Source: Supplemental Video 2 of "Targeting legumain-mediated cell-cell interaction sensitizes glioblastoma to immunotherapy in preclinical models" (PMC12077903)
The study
The authors combine patient single-cell RNA data, cultured macrophages and tumour cells, and mouse glioblastoma models to ask what legumain does in tumour-associated macrophages and in tumour cells.

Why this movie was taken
It belongs to a set of live recordings of macrophages with or without a legumain inhibitor. By file order, Videos 1 and 2 should be mouse Raw264.7 macrophages in the C11 (1 µmol/L) experiment; this one is probably the C11-treated well and Video 1 the control, but neither the caption nor a label confirms this. Cells were seeded in 96-well plates and imaged in an Incucyte system every 15 min for 24 h; this file has 91 frames. There is one panel, with a grey image of the cells. The coloured circles and lines are overlays from the tracking software TrackMate, not fluorescence; the meaning of the colours is not stated. No clock or scale bar is printed.

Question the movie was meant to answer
How do the macrophages move over time in this condition, and how fast?

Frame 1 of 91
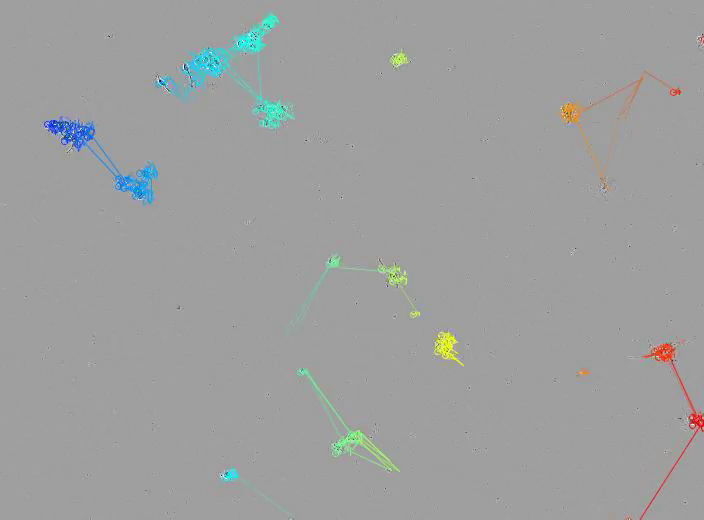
These are probably mouse Raw264.7 macrophages, spread sparsely on a plastic well floor and possibly treated with the legumain inhibitor C11, though no label confirms the treatment. Macrophages like these crawl by pushing out actin-rich protrusions, gripping the surface through integrins and pulling the rear forward with actomyosin. Without a directional cue, they usually wander and turn often. Legumain is a protease that cuts after asparagine, mainly in lysosomes. In other work added legumain promoted breakdown of fibronectin and collagen I, and an inhibitor abolished this (PMC4964568), so blocking it could plausibly alter adhesion or motility. The recording tests whether it does, but needs the control for comparison.

At the start, the macrophages sit singly or in small, loose groups with much open surface between them. At least two near the upper left are elongated with narrow ends, so they are attached and perhaps polarised, although one frame cannot show movement. The overlay already carries dense track knots and long links in this first frame, so it must include positions still to come. The knots would fit macrophages exploring locally; the straight links between distant knots may be tracking jumps between different cells or debris, and should not be read as fast migration.

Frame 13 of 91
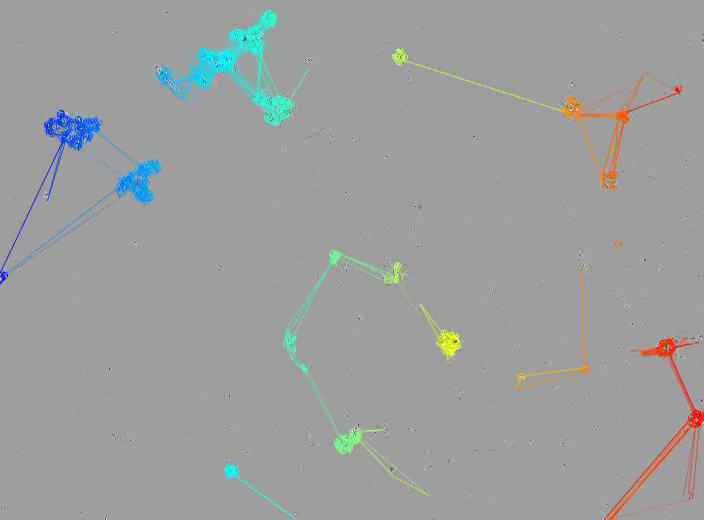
Over about 3 h, the macrophages mostly hold their ground: the same groups occupy nearly the same places, and none visibly crosses the open surface between them. The elongated cell at the edge of the upper-left group stretches to nearly twice its starting length by about 1.5 h, swings its long axis and is shortening again by 3 h, ending close to where it began. This fits a cell that extends and retracts protrusions while remaining attached, with actin pushing the edge out but no front strong enough to carry the body away. Contact with neighbours may also help hold the grouped cells; adhesion itself is not visible here.

New long links, such as the one between the two upper groups, appear without a cell travelling along them, so they probably join different cells or drifting particles and would inflate speed. Links come and go, so the overlay shows a moving time window that includes future positions. Denser knots therefore do not show proliferation or faster movement, and any C11 effect remains untested without the control.

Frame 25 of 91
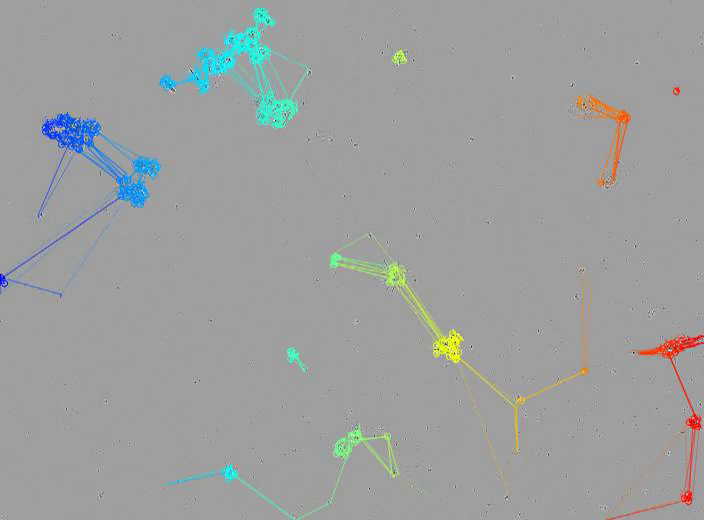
One macrophage now crawls while the groups rearrange in place, about 6 h in. In the upper-right pair, the large upper cell pushes a broad, finely granular margin toward its small neighbour from about 4.5 h, and its dark centre follows by 6 h. The whole body advances by roughly its own width in about 2 h, while isolated cells elsewhere hardly shift, so this is not field drift. A spread leading edge followed by the cell body is what actin-driven protrusion and rear retraction would produce.

In the smaller group at the left, the connected patch gradually resolves into an upper and a lower cluster, with a narrow gap opening from about 4.5 h. Neighbours probably loosened contact as protrusions retracted and actomyosin drew the cell bodies apart, though tracking circles hide the borders. The stretched end cell of the upper-left group rounds into a compact body by about 4 h, without leaving its place. The isolated cell at the top also holds its place as its long link fades, which strengthens the case for tracking jumps. Low displacement elsewhere could be ordinary Raw264.7 behaviour, so it does not suggest a C11 effect.

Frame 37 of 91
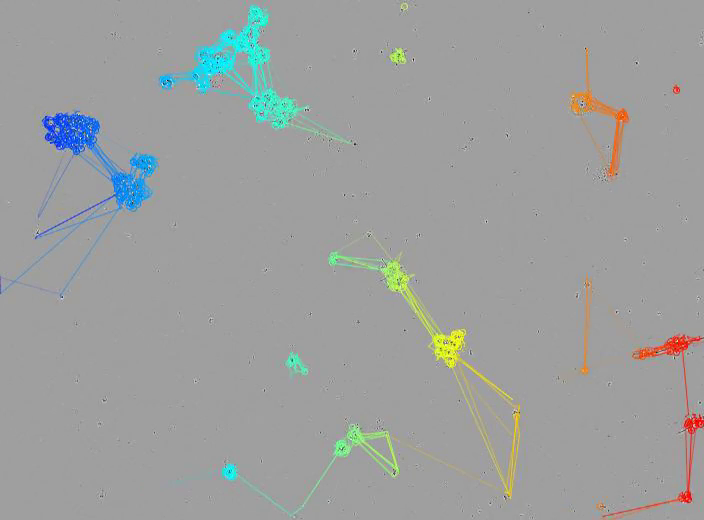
The macrophages keep reworking the shape of their groups without dispersing, now about 9 h in. In the smaller left-hand group, the lower cluster broadens slightly and lies very close to the upper one. The gap has not widened, which weakens my earlier suggestion that actomyosin was drawing the cell bodies apart; repeated protrusion and retraction among attached neighbours fits better. The broadening could be spreading, rearrangement or division, but no dividing cell is resolved. At the edge of the upper-left group, the end cell looks more compact, probably because it has retracted protrusions, yet its body stays put.

At the left border, a persistent detection disappears by about 8.5 h. That cell may have left the field, but the tracker could also have lost it. Many overlapping circles crowd each cluster, so some may mark edges or internal texture rather than whole macrophages. Switching among them could register as speed without real migration.

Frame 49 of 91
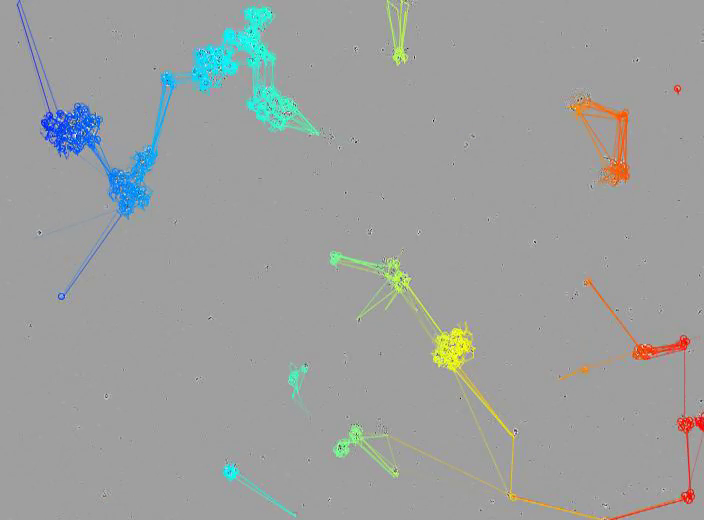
The macrophages are still remodelling mainly within their groups, now about 12 h in. In the smaller left-hand group, the upper cluster stretches toward the lower one from about 11 h, and by 12 h an elongated bridge of detections spans the gap. The earlier separation was therefore reversible, as expected if attached neighbours extend and retract protrusions and regain contact; the membranes themselves are hidden. The large cluster right of centre also changes from lobed to rounder and somewhat broader. Its cells may be spreading or rearranging, or division may have added a cell, but no mitosis is resolved there.

In the upper-right pair, the large lower cell edges away from the cluster side of the field by most of its own width, while isolated cells stay put, so single macrophages do shift. The end cell of the upper-left group keeps its place while a bundle of links grows from it to the left-hand group, with no macrophage crossing between them. Below that group, a small, nearly stationary speck that was briefly detected at about 7.5 h is detected again and linked. This directly supports debris entering the tracks, so long links would overestimate macrophage speed.

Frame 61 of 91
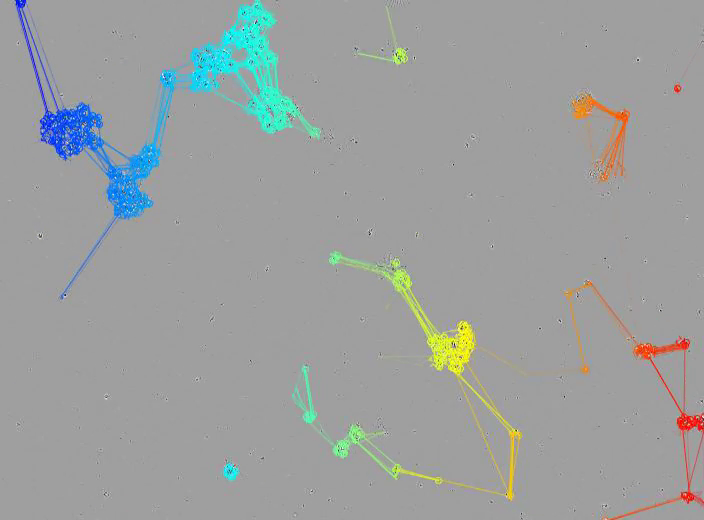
One large macrophage crawls about its own width between 12 and 15 h, while the groups keep growing in place. In the lower patch of the upper-right pair, the cell spreads a granular sheet with a thin curved margin away from its circled body, clearest between about 12.75 and 14.25 h. By 14.75 h the body has pulled in toward that sheet, and only bare track ends remain where it was. Isolated cells do not shift with it, so this is a real move: a spread front that gripped, then a retracting rear. The circles fall away because this thin cell is poorly detected, not because cell material left.

The large cluster right of centre loses its rounded outline: a dense lobe rises at its upper right beside a notch, yet its footprint grows by more than half, so it has not simply returned to its earlier form. Cells at its edge are probably spreading, perhaps with division adding others. In the smaller left-hand group the bridge shortens into a more compact patch but stays beside the lower cluster. The isolated cell near the bottom keeps its position after its long link vanishes. Circle counts and track speeds therefore say little about these cells.

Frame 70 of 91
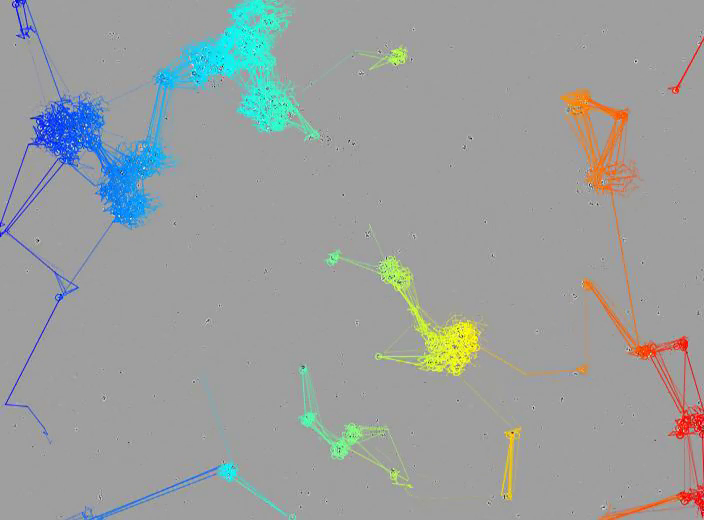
The macrophages still hold their places, now about 17 h in. Every group and isolated cell remains where it was at 15 h, apart from a slight common shift of the isolated cells that looks like field drift, not crawling. The large cluster right of centre fills its notch and rounds up again by about 17 h while staying at least as broad as before, which fits cells spreading into the gap, perhaps joined by new ones.

From about 15.5 to 16 h, short track ends start to fringe almost every cluster, well before circles reach them. Because the overlay includes future positions, the fringe may forecast more active edge ruffling. Its near-simultaneous appearance in separated groups more probably reflects image jitter or changed detection, since unsynchronised cells rarely change behaviour together. The large cell in the lower patch of the upper-right pair stays where it had crawled to, and circles return over its granular texture without a cell arriving. Its texture also appears to draw into a smaller patch, so it may be becoming less spread.

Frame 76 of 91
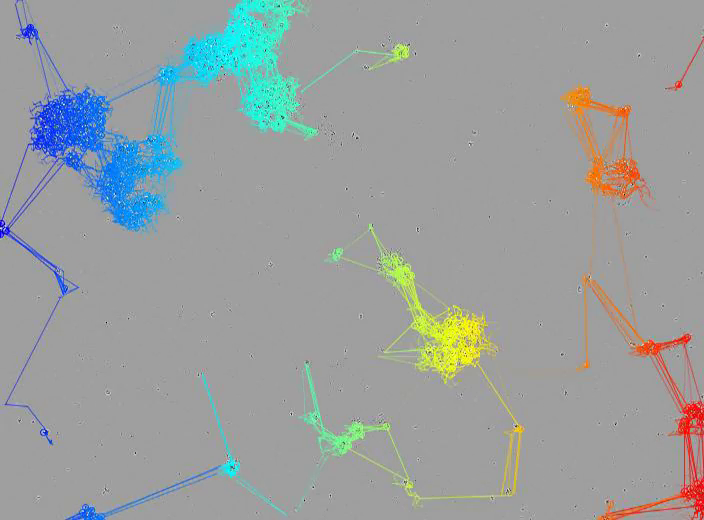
A large macrophage in the upper-right pair rounds up and then separates into at least two bodies, probably by dividing, about 18 h in. The lower cell, flat and granular before, becomes a compact disc with a sharp bright rim at 17.5 to 17.75 h. By 18 h its texture widens away from the old core, and by 18.75 h two circled masses lie well over one parent width apart, with fainter texture between and below them. Adherent cells round up for mitosis because they loosen their grip and stiffen the cortex, and daughters respread as they part, so division fits the order and speed. Chromosomes and a cleavage furrow are not visible, so brief rounding followed by uneven respreading remains possible.

At 17.75 h separated cells jump sideways together for one frame and return, which is field motion and probably explains much of the fringe seen earlier around the clusters. The large cluster right of centre and both left-hand groups also broaden, by spreading or added cells. Near the left border, one detection advances along a pre-drawn path within a few frames, with no cell body making the trip, so a particle or linking jump is likelier than a sprint.

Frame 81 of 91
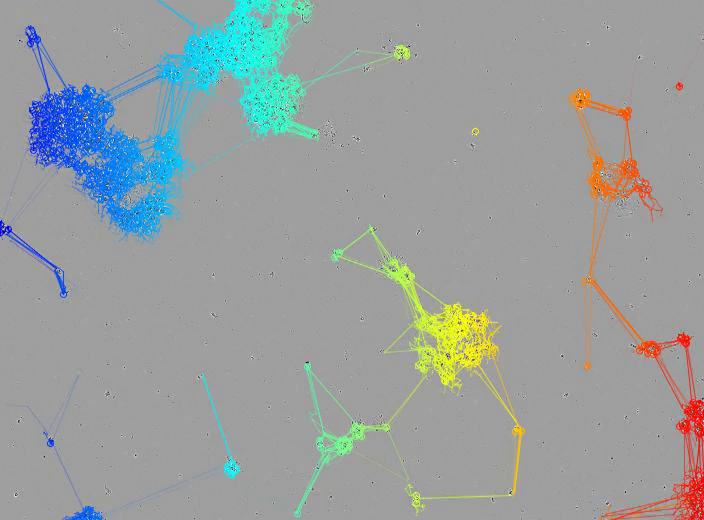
The two left-hand groups close the space between them by about 20 h, probably by cells at the facing edges spreading into contact. Detections fill the gap progressively from about 19 h, while both groups keep their centres, so this is edge growth rather than one group migrating into the other. Protrusions anchored by new adhesions could do this; division adding cells is also plausible, though no mitosis is resolved inside these crowded groups.

In the notch of the lower of these groups, granular texture becomes clearer without circles, and it resembles the flat, poorly detected large cells of the upper-right pair, so a spread macrophage probably lies there untracked. In that pair, the two probable daughters stay apart. From about 19.5 h part of the outer one starts to move off, away from its sister, carrying its circles with it, while a thin granular sheet spreads below the two. This would be the respreading and renewed crawling expected after division, if division is what happened.

Isolated cells stay put as long links fade, and a lone new detection in open space looks like a speck. Most displacement remains small, with no control shown here to judge C11.

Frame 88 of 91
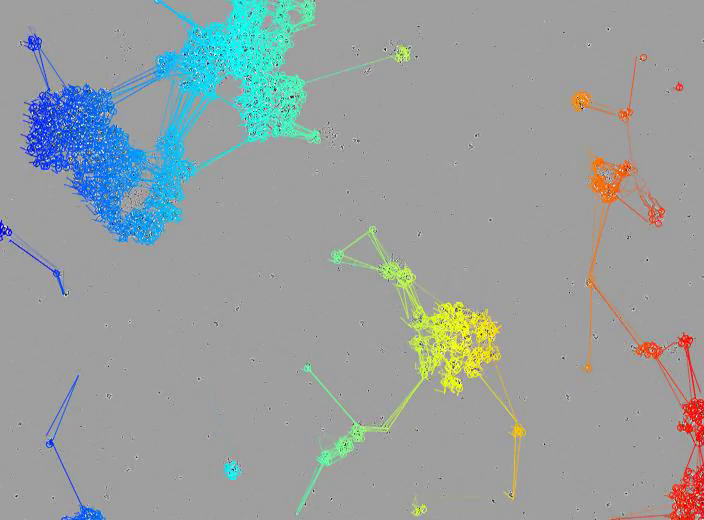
A macrophage crawls away from the upper-right pair, probably a daughter, or part of one, of the cell that rounded up earlier. Its small cluster of circles advances frame by frame, with granular texture moving inside it, and by 21.8 h it lies about two parent-cell widths from where the outer body sat after the separation. Isolated cells shift far less, so drift cannot explain it. The thin sheet that had spread below the pair condenses at about 20.3 h and is drawn back into the core by 20.5 h, so extension and retraction continue beside it.

The two left-hand groups stay joined and their contact thickens into a broad patch, so this time the contact holds, at least for now. Their outer edges advance only slightly while their centres stay put, consistent with macrophages spreading, regripping and adding cells. The lobes of the upper-left group also meet along a wider front. The texture inside the lower left-hand group persists without circles. Below the central cluster, the end detection of a short chain slides into line by about its own width within 30 min, too briefly to establish steady crawling. Most isolated cells move little beyond their shared drift, so long-range migration is rare and any C11 effect is still untested.

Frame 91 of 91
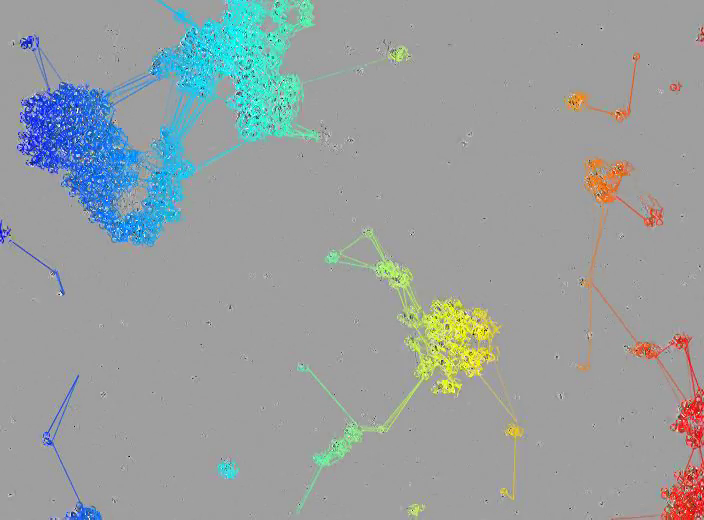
The macrophages end the recording at about 22.5 h still attached and holding their groups. The broad contact between the two left-hand groups persists, and cell-like texture remains untracked inside the lower one. Over the last 15 min, isolated cells, specks and whole groups shift together by a similar amount. Cells this far apart would not crawl in step, so the field moved. The group edges reach many of their pre-drawn track ends during this shift, so the fringe just before it probably forecast field motion more than ruffling, and part of the late outer-edge advance may be drift.

The cell that left the upper-right pair now moves only with the field and keeps its distance, so its crawl has paused rather than reversed.

Overall, the macrophages remodel contacts and their groups expand severalfold in place, by spreading and probably by division. Only a few large, thin cells make real moves, each of one to two body widths over two to three hours. Drift, linking jumps and debris make the track speeds unreliable, and without a labelled control, low motility cannot be attributed to C11.

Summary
Macrophages crawl when actin protrusions grip the surface and actomyosin pulls the body along. If grip and retraction stay balanced, a cell can change shape without travelling. Most of these cells, probably Raw264.7, did that: their groups stayed anchored while edges and gaps changed, and two parts of the smaller left-hand group separated from about 4.5 h and were bridged again by 12 h.

A few large, thin cells in the upper-right pair did more. The upper one crawled about one body width between 4 and 6 h, and the lower one did the same between 12 and 15 h, each behind a spread granular margin. The lower cell then rounded up at 17.5 to 17.75 h and separated into at least two bodies, probably by dividing. One body crawled away by about two parent widths by 21.8 h.

The larger groups expanded throughout and most clearly between 15 and 20 h, when the tracked footprint doubled. The left-hand groups joined by about 20 h and stayed joined. Spreading and division probably both contribute, with easier detection adding to it. Legumain degrades matrix proteins in other settings (PMC4964568), but it is not visible here.

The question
The movie answers how the cells move better than how fast. Most remodel in place while their groups expand outward; frames 1, 37 and 61 show persistent positions, and 61, 81 and 91 show expansion and contact. The moves that can be followed by cell texture are short, one to two body widths in two to three hours (frames 17 to 25, 49 to 61 and 78 to 88). Long links joining cells to specks, a one-frame field jump at 17.75 h and another shift in the final 15 min make the track speeds untrustworthy, and there is no scale bar. C11 treatment is unconfirmed. In Video 1, the likely partner, groups also stay anchored and the tracked footprint also about doubles from 15 h to the end, so nothing here points to a C11 effect on expansion; speed cannot be compared safely.

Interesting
1. Larger groups expanded several times over while the isolated cells at top and bottom grew little. Contact or local density might favour survival, spreading or division, or the isolated objects might be unhealthy cells or debris. I am fairly sure of the difference, but not of its cause. Nuclear labelling, a viability dye and raw phase images at several seeding densities would test it.

2. The cell that crawled, rounded up and split was about twice as wide as a tracking circle when round (frames 71 to 78). It may be a polyploid or multinucleate macrophage dividing, or a giant cell that rounded briefly and respread in pieces. I am moderately sure of division. Labelled histone and membrane would show chromosomes, furrow and daughter number.

3. The lower left-hand group ended around a patch of granular texture without circles (frames 81 and 91). It resembles the flat large cells of the upper-right pair, so an undetected spread macrophage is the likeliest reading; dying cells or engulfed debris remain possible. Confidence is moderate to low. Membrane and death dyes, a pH-sensitive engulfment probe and manual segmentation would distinguish them.

